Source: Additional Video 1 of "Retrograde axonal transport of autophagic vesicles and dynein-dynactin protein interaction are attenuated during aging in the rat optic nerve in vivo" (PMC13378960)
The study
The authors use two-photon microscopy to film axonal transport of autophagic vesicles in the optic nerve of living, anaesthetised female Wistar rats, and compare young adults (3 months) with old animals (over 18 months).

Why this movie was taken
It is a representative recording of labelled axons. An AAV carrying LC3 fused to the red fluorescent protein mScarlet was injected into the eye 3 weeks earlier, so labelled structures in the nerve lie inside retinal ganglion cell axons. Spots are LC3-positive autophagic vesicles; diffuse signal is cytosolic LC3. Signal is shown in grey. The site is about 1 mm from the optic nerve head; acquisition was synchronised to breathing. The soma side is left; the arrow marks anterograde (rightward). Coloured, numbered lines with circles are an added overlay, apparently vesicle tracks. The caption mentions young and old rats, but both frames checked are labelled "Young"; whether an old-rat part is included is unsure. The printed clock runs from 0 to 178.23 s. Scale bar 10 µm.

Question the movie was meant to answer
Do the labelled vesicles move along the axons, and if so in which direction and how far?

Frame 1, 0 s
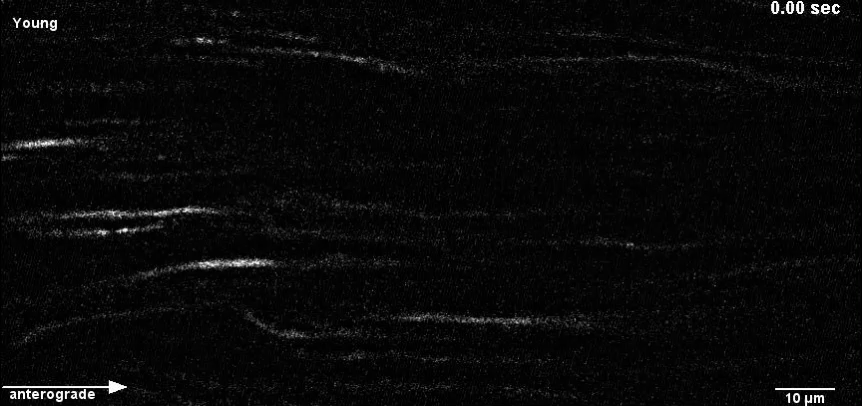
The axons here belong to retinal ganglion cells, whose somata lie in the retina to the left and whose terminals lie far away in the brain. The LC3-mScarlet they express exists in two pools: soluble protein spread through the axoplasm, and lipid-anchored protein concentrated on autophagic membranes. In cultured neurons, autophagosomes form largely in distal axons, enclose worn proteins and organelles, and are carried by dynein along microtubules toward the soma, fusing with lysosomes and acidifying on the way. Kinesins can pull the other way, so pauses and reversals are possible. mScarlet tolerates acid fairly well, so spots may include both immature and acidified vesicles. The recording asks whether this traffic runs in a living nerve, in which direction and how far.

In this young animal, roughly parallel axons carry mostly diffuse LC3, probably at differing expression levels, although their fading ends may simply leave the optical plane. Few compact spots stand out. The clearest candidate lies in the lower of two neighbouring labelled axons near the soma side, beside a short dim gap, with another possible vesicle in an axon near the upper edge. Sparse spots would fit low basal autophagy, but dim vesicles could hide in the cytosolic signal. One instant cannot show whether any of them is moving.

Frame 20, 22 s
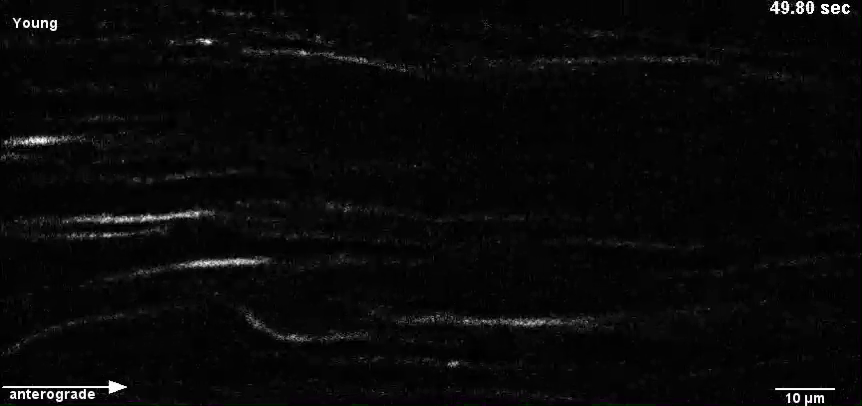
Autophagic vesicles are moving along several axons, mostly away from the soma. In a dim axon near the lower edge, an LC3 spot that is distinct by about 16 s on the printed clock shifts roughly 9 µm anterogradely by 50 s, averaging near 0.3 µm/s. It advances fastest up to about 34 s, then slows and nearly stalls. A second spot, in a thin axon on the distal side, covers about 13 µm outward in the first 24 s (near 0.6 µm/s). A third runs outward in a faint soma-side axon, about 7 µm between 16 and 21 s. Late in this interval a faint spot beside the long upper axon drifts some 4 µm toward the soma. The spot near the upper edge barely shifts meanwhile, so tissue drift cannot explain these runs; it is probably a paused or tethered vesicle.

Such speeds fit motor transport with pauses, probably kinesin for the outward runs, against the soma-directed traffic usual in cultured neurons. Motors are not labelled here.

The spot I favoured in the lower of the two paired axons probably creeps about 4 µm distally by 24 s, then holds its place within strong cytosolic LC3.

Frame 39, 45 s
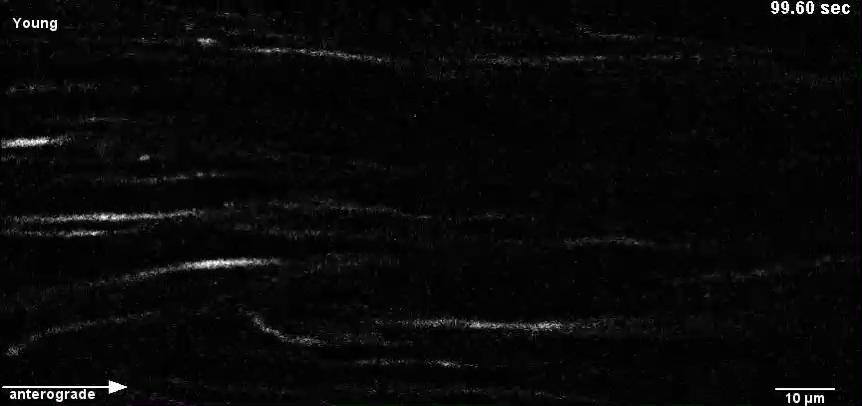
Traffic now runs in both directions. The outward-moving vesicle near the lower edge resumes its run, so its near-stall was a pause. It holds until about 58 s on the printed clock, advances roughly 5 µm by 66 s (about 0.6 µm/s), slows, then covers about 5 µm more between 76 and 86 s before it is lost, perhaps out of focus. Such travel probably reflects kinesin re-engaging after a tether, obstacle or opposing dynein.

In a thin soma-side axon, a compact LC3 spot travels about 13 µm toward the soma between 71 and 84 s, near 1.0 µm/s, as expected of dynein. From about 87 s the brightest spot there instead moves outward, some 6 µm by 100 s, while a fainter one continues somaward. Either two vesicles pass each other, or one reverses. A dimmer spot beside the long upper axon also drifts somaward.

The vesicle near the upper edge stays put and brightens from about 70 s; focus or LC3 recruitment could explain this.

In the faint axon just above the thin one, a spot emerges by about 97 s and is compact at 99.6 s. Arrival or entry into focus seems likelier than formation there.

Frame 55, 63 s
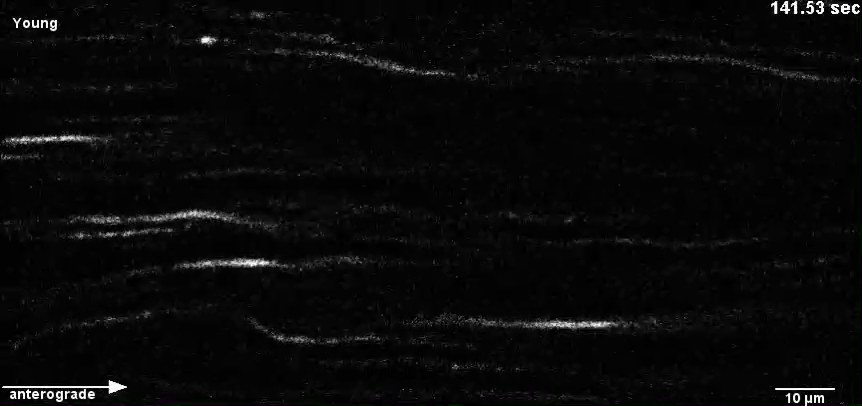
Outward transport continues between about 100 and 142 s on the printed clock. In the long axon near the upper edge, an LC3 peak that crept only slowly until about 108 s then advances roughly 18 µm anterogradely by 139 s, averaging near 0.6 µm/s. It rises only modestly above cytosolic LC3 but keeps one direction through many time points, while another peak in the same axon barely shifts. A vesicle carried by kinesin therefore explains it better than moving focus or random fluctuation. In the thin soma-side axon, the outward spot covers another 6 µm by 113 s.

The autophagic vesicle near the upper edge holds its place within about 1 µm. Its brief dimming near 98 s has reversed by 102 s, which suggests a change of focus. A second spot, in the lower of the paired axons, also shifts by less than 2 µm after 105 s. Tethers, balanced opposing motors or local obstacles could hold such vesicles.

The spot seen on the soma side at 99.6 s fades by about 107 s without a clear path, so its direction stays unknown.

By 142 s the bright stretches of several separate axons have extended distally together. A tilting focal plane explains this better than synchronised flow of soluble LC3.

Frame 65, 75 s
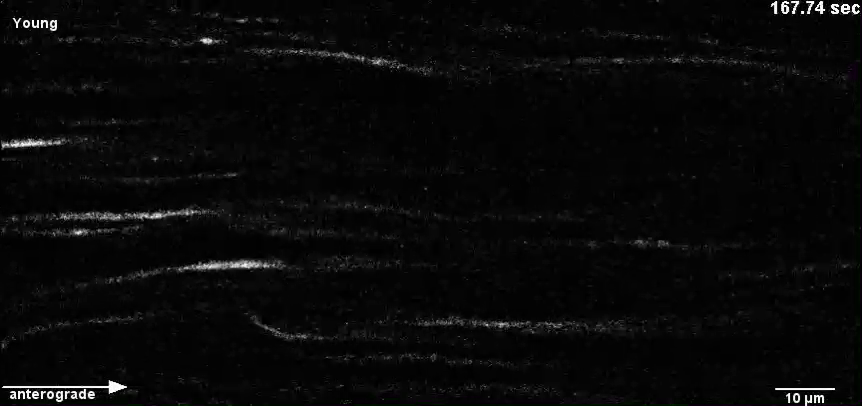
Autophagic traffic is now brisk in both directions. A small LC3 spot appears in a barely labelled soma-side axon by about 160 s on the printed clock. It sits about 2 µm closer to the soma by 162.5 s and about 7 µm closer again by 168 s, averaging near 1.1 µm/s. This is probably a dynein-driven run like those of autophagosomes in cultured neurons.

At least four vesicles travel outward. In the long upper axon the earlier peak runs on until about 158 s, and a second follows behind it, advancing roughly 17 µm between 142 and 168 s (near 0.65 µm/s) as a compact spot brighter than the surrounding cytosol. In a thin axon on the distal side, a bright spot held until about 144 s moves some 12 µm by 168 s. In the dim axon near the lower edge, another covers about 8 µm between 142 and 150 s. Their different start times argue against a shared focal shift, and kinesin is the likely motor.

The docked vesicle near the upper edge still does not travel. Its slight dimming at 168 s could reflect focus and need not mean LC3 loss. Mobile and held vesicles therefore coexist in this young nerve.

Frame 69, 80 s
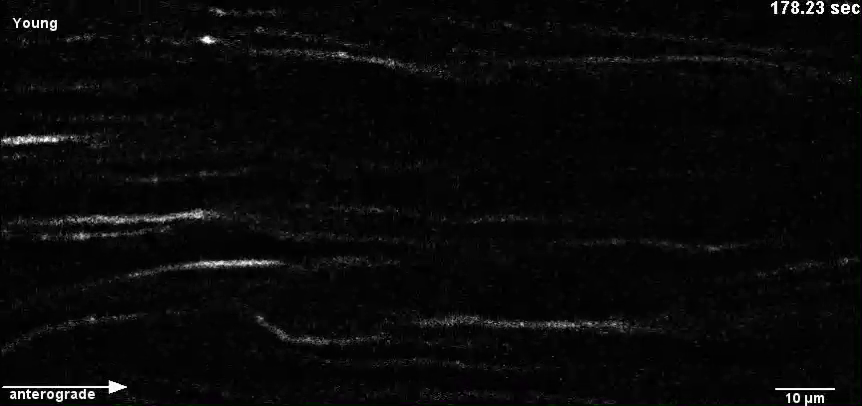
Autophagic traffic toward the soma is now on firmer ground, with two vesicles running that way. The spot in the barely labelled soma-side axon moves about 4 µm further toward the soma by 173 s on the printed clock (roughly 0.7 µm/s). It then fades, although a faint spot some 5 to 6 µm further somaward at 178 s could be the same vesicle. In the thin axon just below it, a second LC3 spot travels in the same direction, covering about 10 µm between 170 and 178 s without a visible pause, near 1.3 µm/s. Both match dynein-driven carriage; in cultured neurons such travel brings autophagosomes to degradative lysosomes.

The outward vesicle in the long upper axon nearly halts from about 168 s, so its run gives way to a pause. In the thin distal axon, at least one bright spot still creeps outward, about 3.5 µm by 176 s. The docked vesicle near the upper edge stays put and brightens again, so its dimming was probably focal.

Within three minutes, this young nerve therefore shows vesicles moving in both directions and others held in place. These few runs do not establish a prevailing direction or any effect of age.

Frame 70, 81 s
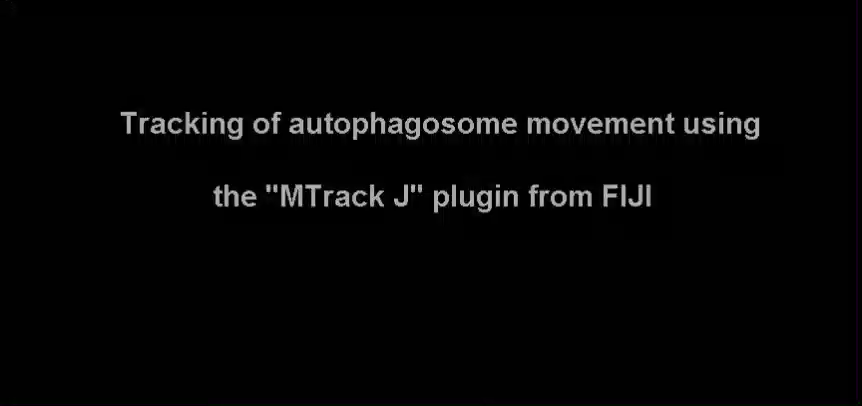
The nerve itself is not shown here: a title card replaces the axons, announcing that autophagosome movement will be tracked with MTrackJ, a Fiji plugin. The disappearance of every axon and vesicle therefore says nothing about transport, and the tally still stands: several outward runs, fewer runs toward the soma, and a vesicle near the upper edge that stayed put.

If the same recording returns with tracks, they can test these identifications, especially the faint soma-directed vesicles and the outward peaks within the brighter cytosol of the long upper axon. Tracks follow only vesicles that stand out from cytosolic LC3 and stay in focus, so a track's end need not mean that a vesicle stopped or was degraded. The card's word "autophagosome" is also narrower than the label: LC3-mScarlet alone probably cannot separate immature autophagosomes from those already fused with endosomes or lysosomes.

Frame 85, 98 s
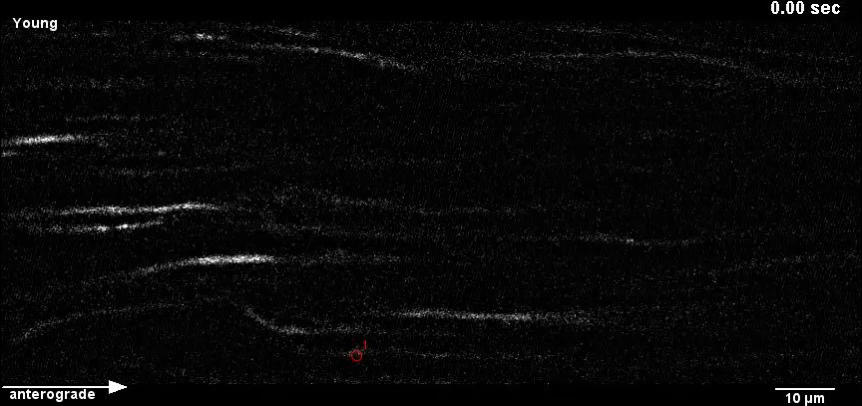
The nerve is back at the start of the same young-animal recording, with the clock at 0.00 s and the same axon pattern. No new transport has occurred, and this is not an independent sample of the nerve.

What is new is the authors' first track, a single mark in the dim axon near the lower edge, probably on the outward-moving vesicle I followed from about 16 s. If so, that vesicle was already in the axon at time zero and did not form during the recording. Its LC3 signal barely rises above the axoplasm under the mark, so identifying it here probably relied on its later movement.

The spot near the upper edge, which I read as a docked vesicle, carries no mark, nor does the spot that starts its outward run now in the thin distal axon. The authors may be tracking only some mobile vesicles, or may not count these as autophagosomes, so their identity stays open. The soma-directed vesicles appeared later in the recording, so their lack of tracks now says nothing against them.

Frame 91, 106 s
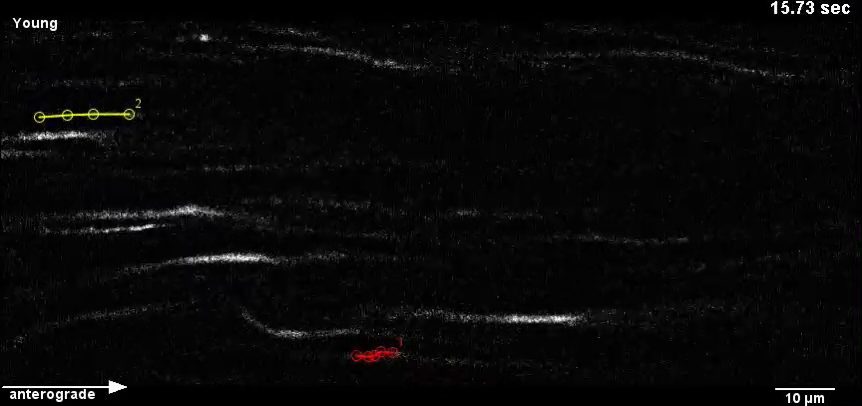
Outward autophagic traffic varies in pace between axons. The authors' second track begins at 7.86 s on the printed clock in a faint axon on the soma side and covers about 15 µm anterogradely by 15.73 s, without a pause between time points. That averages near 1.9 µm/s, faster than any other run so far and in the range of fast kinesin transport. In the unmarked showing, weak LC3 peaks lie at these positions and one is distinct by 15.7 s. Each step still spans 4 to 6 µm, so linking one spot from frame to frame rests partly on the authors' judgement.

The vesicle in the dim axon near the lower edge advances about 6 µm by 10.5 s (roughly 0.6 µm/s), then holds until 15.7 s. Its halting travel thus began before I could see it clearly. The vesicle running outward in the thin distal axon at about 0.6 µm/s is left unmarked, so the tracks are a sample of the traffic, not all of it. Because the runs differ within one nerve, the cause is probably local to each axon or vesicle, such as its motors or obstacles. The docked spot near the upper edge remains in place and unmarked.

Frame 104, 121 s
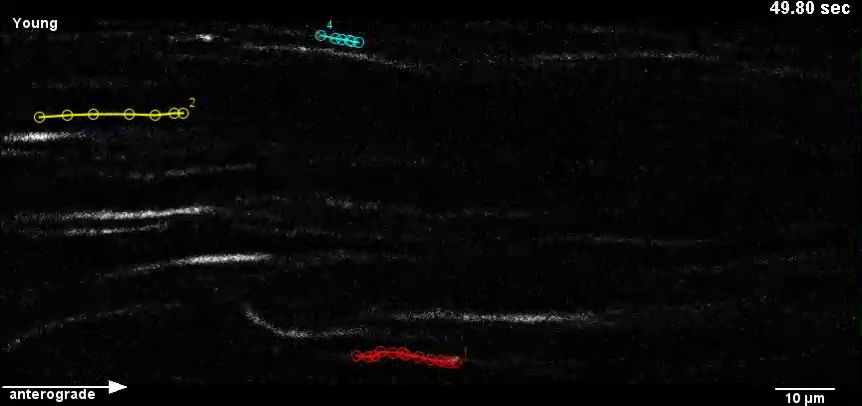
Traffic toward the soma is already under way in the first minute. The authors' track 4 starts about 37 s on the printed clock in a faint axon beside the long upper one, and extends roughly 6 µm somaward by 49.8 s, supporting the faint spot I followed there. It averages near 0.5 µm/s and is quickest in its last step, as if dynein gained the upper hand after a hesitant start; in the unmarked showing the spot is dim but visible along the first part of this path.

The fast outward vesicle slows from about 1.7 to 0.6 µm/s and its track ends near 24 s, after about 25 µm. Its run is therefore less uniform than it first seemed, and it may have stalled or left focus.

The lower vesicle advances about 10 µm more, fastest between 26 and 31 s and nearly still from 39 to 45 s, confirming its stop-and-go travel. The docked spot stays put while its neighbour moves somaward, so local attachment, rather than tissue motion, probably separates them.

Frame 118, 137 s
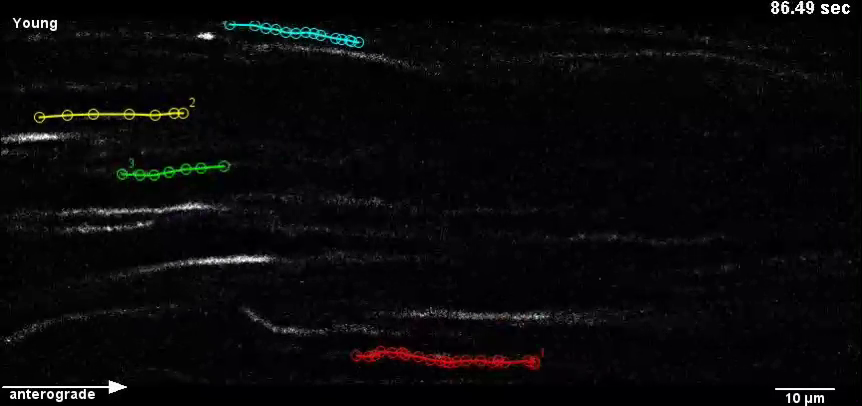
Vesicles now travel toward the soma in two separate axons while a third still moves outward, so this young nerve carries opposing autophagic traffic at the same time. The authors' track 3 begins near 71 s on the printed clock in a thin soma-side axon and covers about 17 µm somaward by 86.5 s. It advances in every time step, averaging about 1.1 µm/s, as expected of processive dynein. It follows the compact LC3 spot seen without marks until about 84 s, so this path is among the best supported. At the last step two spots lie close together, and the link depends on which is taken.

The vesicle of track 4 pauses until about 55 s, then moves some 15 µm further somaward by 81 s, near 0.6 µm/s, and adds nothing visible by 86 s. It may be pausing or out of focus.

The outward vesicle advances about 13 µm in bursts near 0.8 µm/s, separated by slow phases, and is nearly still after 81 s. Since it keeps its direction after each stop, kinesin probably re-engages after interruptions. The docked spot remains in place.

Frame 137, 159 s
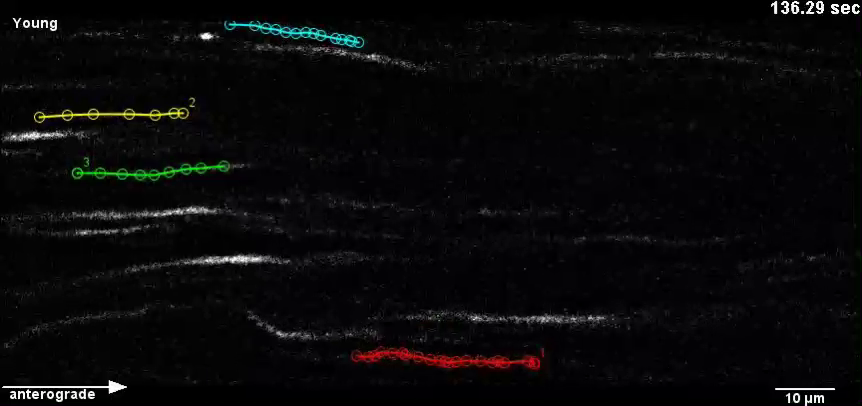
The vesicle of track 3 completes an essentially uninterrupted run toward the soma, moving about 7.5 µm further by roughly 92 s on the printed clock, near 1.4 µm/s. Its track ends after about 25 µm while it is still travelling fast, which fits processive dynein carriage; it probably left focus or became too dim to follow. The brighter spot at this place, however, moves outward from about 87 s, so the authors' linking assumes that two vesicles passed each other and not that one reversed.

From about 94 to 136 s no track gains visible length and no new one starts. This is a gap in the tracking rather than a halt of traffic, because unmarked outward peaks keep moving: the one in track 3's axon until about 113 s, and one in the long upper axon that covers some 17 µm between 108 and 136 s. Outward track 1 stays at its roughly 30 µm, and somaward track 4 adds nothing; I cannot tell prolonged pauses there from loss of view. The docked spot keeps its place.

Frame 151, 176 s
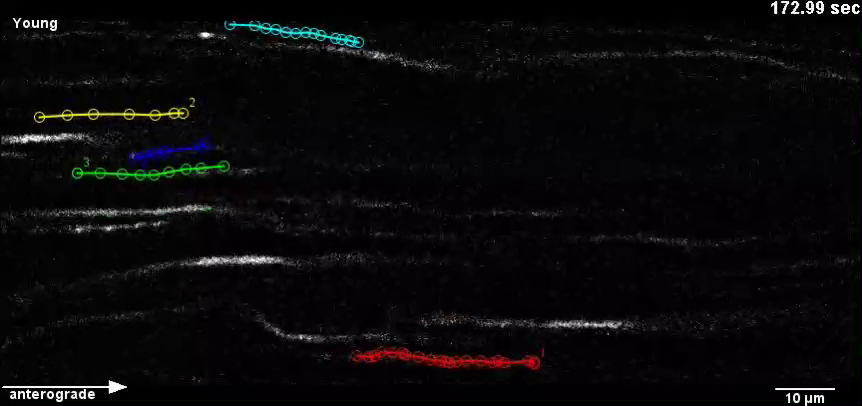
Another autophagic vesicle travels toward the soma while several move outward without marks. The authors' fifth track, begun by about 160 s on the printed clock, follows the spot I had linked in the barely labelled soma-side axon, so their tracking supports that identification. The vesicle moves about 8 µm by 168 s (near 1.0 µm/s), then some 3.5 µm more by 173 s (about 0.65 µm/s). A compact LC3 spot lies along this path in the unmarked showing, making it easier to trust than several others. The run fits dynein carriage that slows without reversing; changing motor engagement or local crowding could explain that.

The tracks now comprise two outward and three somaward runs, too few to establish a directional bias. They also leave out the outward runs in this interval: two vesicles in succession along the long upper axon, one in the thin distal axon and one near the lower edge. Some lie in brighter cytosol, where a vesicle is harder to tell from a fluctuation, but each progresses steadily. The second somaward vesicle is also unmarked so far, and the docked spot stays put.

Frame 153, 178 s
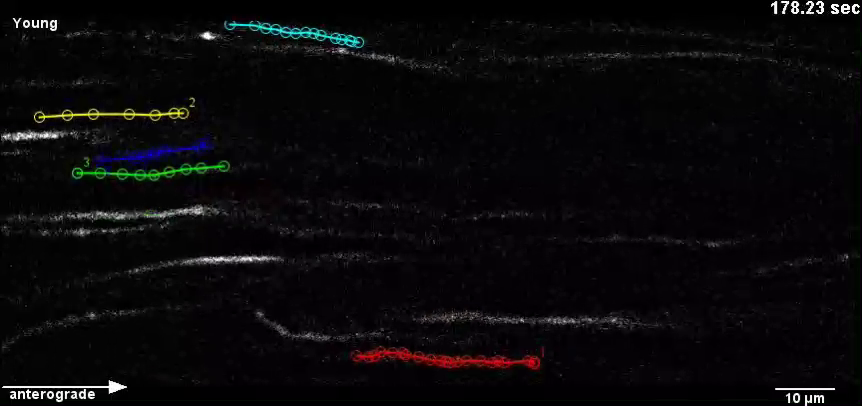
The vesicle of track 5 completes its run toward the soma as the recording ends. Its track gains nothing between 173.0 and 175.6 s on the printed clock, then extends about 6 µm somaward by 178.2 s. That is near 2.3 µm/s if the vesicle really paused, or 1.1 µm/s on average if it was simply not marked at the middle time point, as its LC3 is barely visible there. Either fits dynein carriage, so a pause is possible but not shown. The path totals roughly 18 µm.

The second somaward vesicle I reported late in the first viewing never receives a track. Its LC3 spot nevertheless advances by similar steps through four time points, so I still count it as a likely run; starting only 8 s before the end, it may have been too brief for the authors to mark. The docked spot keeps its place to the end.

This young nerve therefore finishes with three tracked somaward runs and two outward runs, beside several unmarked ones that are mostly outward, without establishing a prevailing direction.

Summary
Retinal ganglion cell axons move autophagic vesicles along microtubules. In cultured neurons dynein carries most of them toward the soma, while kinesins can pull outward. In this young nerve LC3 was mostly diffuse, with few distinct vesicles. Times below are from the printed clock.

The authors track five vesicles. One travelled outward in bursts and pauses, about 30 µm from 0 to the mid-80s s. A second ran outward about 25 µm between 8 and 24 s, slowing from near 1.9 to 0.6 µm/s. Three moved toward the soma: about 22 µm from 37 to 81 s, with a pause; about 25 µm from 71 to 92 s; and about 18 µm from 160 to 178 s. Other spots move without tracks, mostly outward at about 0.5 to 0.65 µm/s, including two in succession along the long upper axon (108 to 168 s). Traffic therefore continues between 94 and 136 s, when no track grows. One untracked spot runs somaward at 170 to 178 s. An LC3 spot near the upper edge stayed put throughout. Motors were not labelled, so their roles are inferred. The second half replays the same recording with tracks.

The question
The movie answers partly. Labelled vesicles do move along axons, in both directions: the authors tracked two outward and three toward the soma, over roughly 18 to 30 µm. The frame at 137 s of the movie shows four of these paths, and the one at 178 s all five. The outward run near the lower edge is also plain without tracks, at 22 and 45 s, as are much of the somaward runs at 71 to 92 s and 160 to 178 s. Parts of the other paths rest on the authors' linking. Distances are minimum values, because vesicles can leave focus. The same preparation in another study of 3-month-old rats had about half of the vesicles stationary and 85% of moving ones somaward (PMC11134632); this single field neither confirms nor refutes that bias. No old animal appears in this movie, so age effects cannot be judged.

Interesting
1. An LC3 spot keeps its place for 178 s while a vesicle in an axon close by moves somaward. It brightens from about 70 s. It could be a tethered autophagosome, or an LC3 aggregate. Immobility is fairly certain, identity is not. Longer filming with lysosomal, mitochondrial and lipidation-deficient LC3 markers would help.

2. In one thin axon a spot runs somaward from 71 s, and from about 87 s the brightest spot there runs outward for some 12 µm. Two vesicles may have passed, as the authors' track implies, or one may have reversed, which would suggest that opposing motors share a cargo. I cannot decide at one image every 2.6 s. Faster imaging and photoactivating single vesicles would tell.

3. All five tracked vesicles lie in weakly labelled axons, whereas several untracked outward peaks lie in brighter ones. Bright cytosolic LC3 may hide vesicles and bias which runs are counted, or high LC3 expression may alter traffic. The pattern is clear, its cause is my guess. Varying AAV dose, or using a second autophagosome marker, would test it.

